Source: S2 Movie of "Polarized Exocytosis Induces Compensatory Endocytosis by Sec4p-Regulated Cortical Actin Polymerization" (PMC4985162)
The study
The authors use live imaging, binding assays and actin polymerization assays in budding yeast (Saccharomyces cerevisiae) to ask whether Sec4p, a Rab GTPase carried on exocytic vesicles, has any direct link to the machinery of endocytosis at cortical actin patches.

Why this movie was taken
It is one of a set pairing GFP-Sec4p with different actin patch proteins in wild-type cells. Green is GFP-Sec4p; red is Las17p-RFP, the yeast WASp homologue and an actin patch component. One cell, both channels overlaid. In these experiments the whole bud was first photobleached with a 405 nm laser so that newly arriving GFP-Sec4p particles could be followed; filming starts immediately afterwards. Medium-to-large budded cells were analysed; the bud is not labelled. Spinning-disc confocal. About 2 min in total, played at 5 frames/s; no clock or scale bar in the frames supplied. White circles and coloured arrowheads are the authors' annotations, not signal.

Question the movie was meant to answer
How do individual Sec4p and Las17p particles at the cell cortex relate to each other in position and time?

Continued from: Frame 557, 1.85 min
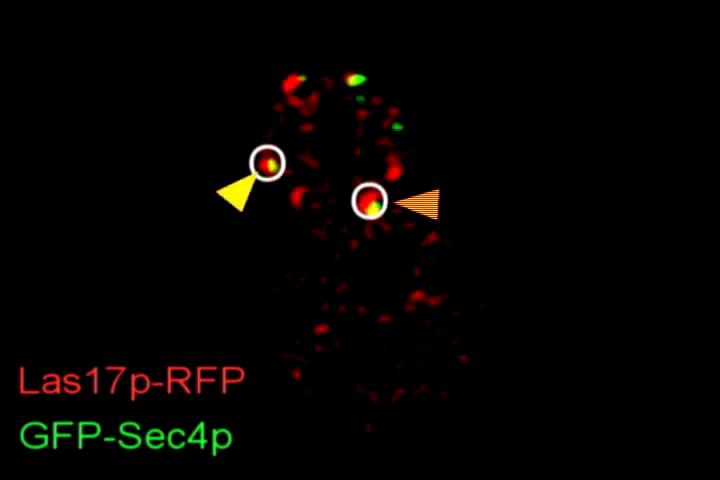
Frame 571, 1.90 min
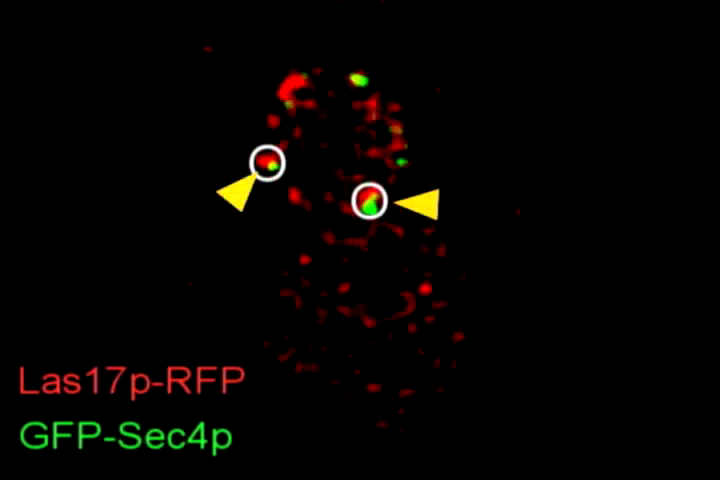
The fifth circled endocytic site moves progressively toward Sec4p while the fourth stays in its shared phase. At the fifth, Sec4p on the neck-facing edge of a bright Las17p patch grows steadily, by about half over 3 s, as Las17p falls by about a quarter. By the end it is a larger particle whose core is nearly free of Las17p, with a narrow overlap where Las17p remains on the other side. The returned Sec4p is therefore lasting, and may be a second vesicle engaging, or several arriving, as the coat begins to come off. Two neighbours separating at this resolution could look similar.

At the fourth site, Sec4p stays compact on the inner side beside strong Las17p, extending their contact to about 14 s without handover. The duration of this shared phase evidently varies between sites.

The tip Sec4p particle persists with less Las17p overlap. Weak Sec4p specks on the opposite flank change between images and cannot be followed individually. The persistent neck patch still lacks Sec4p.

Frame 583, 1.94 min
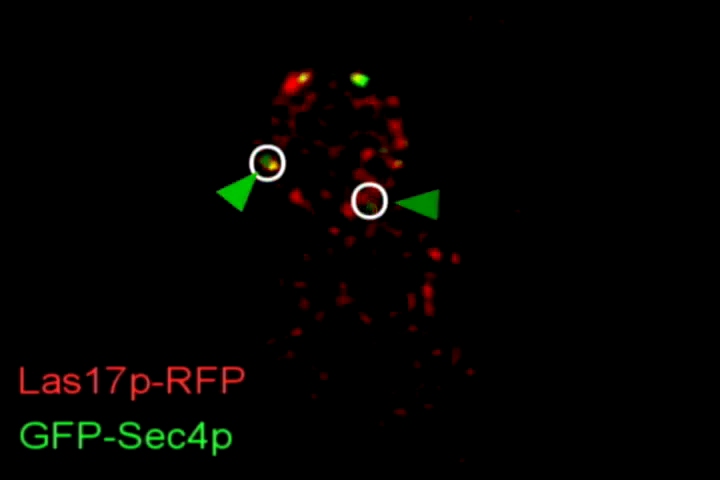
The fourth endocytic site loses about half its Las17p within about 1 s, after roughly 15 s of contact, while Sec4p stays and now also shows faintly on the outward side, where Las17p was strongest. This fits a coat coming apart around a retained vesicle. Las17p still overlaps Sec4p in a small inner spot, so the exchange is incomplete. In other work Las17p stays at the base of the invagination (PMC10011730), so this is more likely a residue or a neighbour than Las17p carried inward.

At the fifth site, Las17p dims further while a Sec4p core, now almost free of Las17p, stays bright; then Sec4p also drops to a trace about 1 s later, with faint Las17p still alongside. Sec4p thus outlasts the Las17p it overlapped only briefly, perhaps because the vesicle fused and released it. The bright tip Sec4p particle holds through the same step, which argues against bleaching or a general loss of focus.

Across the tip, Sec4p strengthens at one end of a large Las17p patch, a new contact too young to order. The persistent neck patch still lacks Sec4p.

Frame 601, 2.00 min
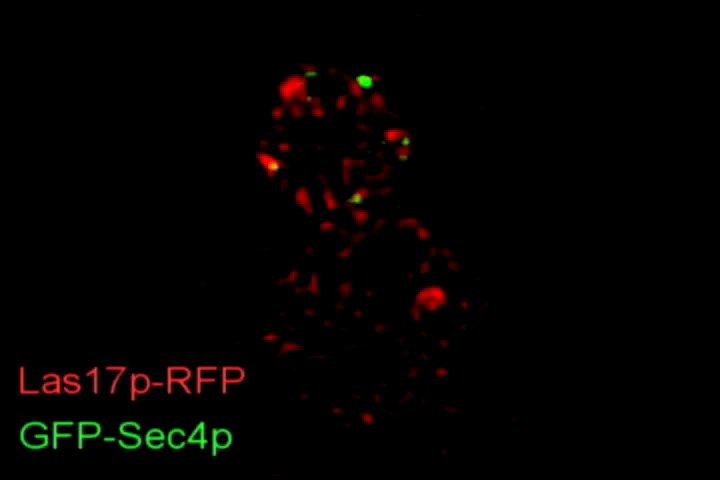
The fourth endocytic site reaches a mainly Sec4p phase but does not stay there. For about 2–3 s Sec4p is the stronger signal at the spot, itself fading, with only weak Las17p in and around it. Then Las17p reappears on the outward side and becomes a bright, elongated patch overlapping Sec4p at its inner end, so the handover is not completed. A new patch could be assembling beside the retained vesicle, or the original patch may have returned to focus; one image is too little to tell.

The fifth site loses its last Sec4p trace. Sec4p then builds over 2–3 s on Las17p just beside it, probably a separate encounter.

At the tip, the bright Sec4p particle persists as its Las17p overlap disappears. Across from it, Las17p enlarges while Sec4p moves from overlap to a speck at its edge, so the opposite outcome also occurs. Las17p near the neck and in a large mother patch lacks visible Sec4p, consistent with vesicle contact being selective.

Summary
Budding yeast delivers Sec4p-bearing secretory vesicles to the bud cortex, where Las17p patches mark sites of endocytosis. The brightest, longest-lasting Las17p patches were mainly in the bud; most mother spots were faint and changed within a few seconds. Nearly all visible Sec4p was in the bud, first clustered near the tip, then more scattered from about 1.5 min.

At the first circled site, Las17p was alone at 0.00 min, Sec4p joined at about 0.30, and Sec4p outlasted Las17p until about 0.45. The second resembled this between 0.57 and 0.75 min, but only in one lobe of an elongated patch. The third did so between 0.75 and 0.93, but Sec4p then lingered beyond 1.25 as Las17p returned around it. The fourth gained Sec4p after 1.63, held both proteins for about 15 s, became briefly Sec4p-dominated, and showed both again at 2.00. The fifth had one transient contact, then a second (1.83–1.93) in which Sec4p briefly outlasted the Las17p it overlapped.

Vesicles probably met patches already holding abundant Las17p, sometimes still rising, then fused or released Sec4p, but neither fusion nor membrane uptake is visible. Images about 1.2 s apart limit fine timing, and a possible focus change in the bud at about 1.3–1.4 min weakens the order there.

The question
Partly answered. Sec4p particles meet some Las17p patches, and the clearest sequence is Las17p alone, several seconds of overlap, then Sec4p alone. It is visible at sites one (0.00–0.45 min) and three (0.75–0.93), and less cleanly at two (0.57–0.75), where Las17p stayed bright alongside.

The order is not universal. Uncircled Sec4p often faded first (0.67, 0.93, 1.25 min), tip Sec4p sometimes preceded strong Las17p, and sites four and five did not give clean handovers. The authors' chosen sites may also favour the sequence. One cell and limited resolution cannot separate physical contact from close neighbours, or show that Las17p recruits Sec4p.

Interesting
1. Sec4p and Las17p met repeatedly at nearly the same flank position, as the third site (0.67–1.35 min) and the fourth (1.59–2.00), and Sec4p stayed far longer than the roughly 5 s known for one tethered vesicle. Shared tethering hot spots are known (PMC9671497), so this could be one where uptake also recurs. Confidence is low to moderate, because the cell lacks a fixed landmark. Faster, longer imaging with septin and exocyst markers could compare recurrence with randomized positions.

2. The patch near the neck showed Las17p without visible Sec4p from about 1.4 min to the end, losing about half its brightness after 1.6, whereas patches higher on that flank acquired Sec4p. Its span of more than 30 s may include successive patches, as one usually lasts about 30 s (PMC10011730). Vesicle supply or patch composition could limit contact. Confidence is moderate for the absence, low for the cause. Imaging with Myo2p or Abp1p, and redirecting the actin cables, would help.

3. Sec4p stayed on the inner side of Las17p at the fourth site for about 12 s (1.70–1.90 min), perhaps because the vesicle was held just beneath the membrane. Confidence is low, near the resolution limit. Two-colour super-resolution imaging, with channel registration beads and a membrane marker, would test it.

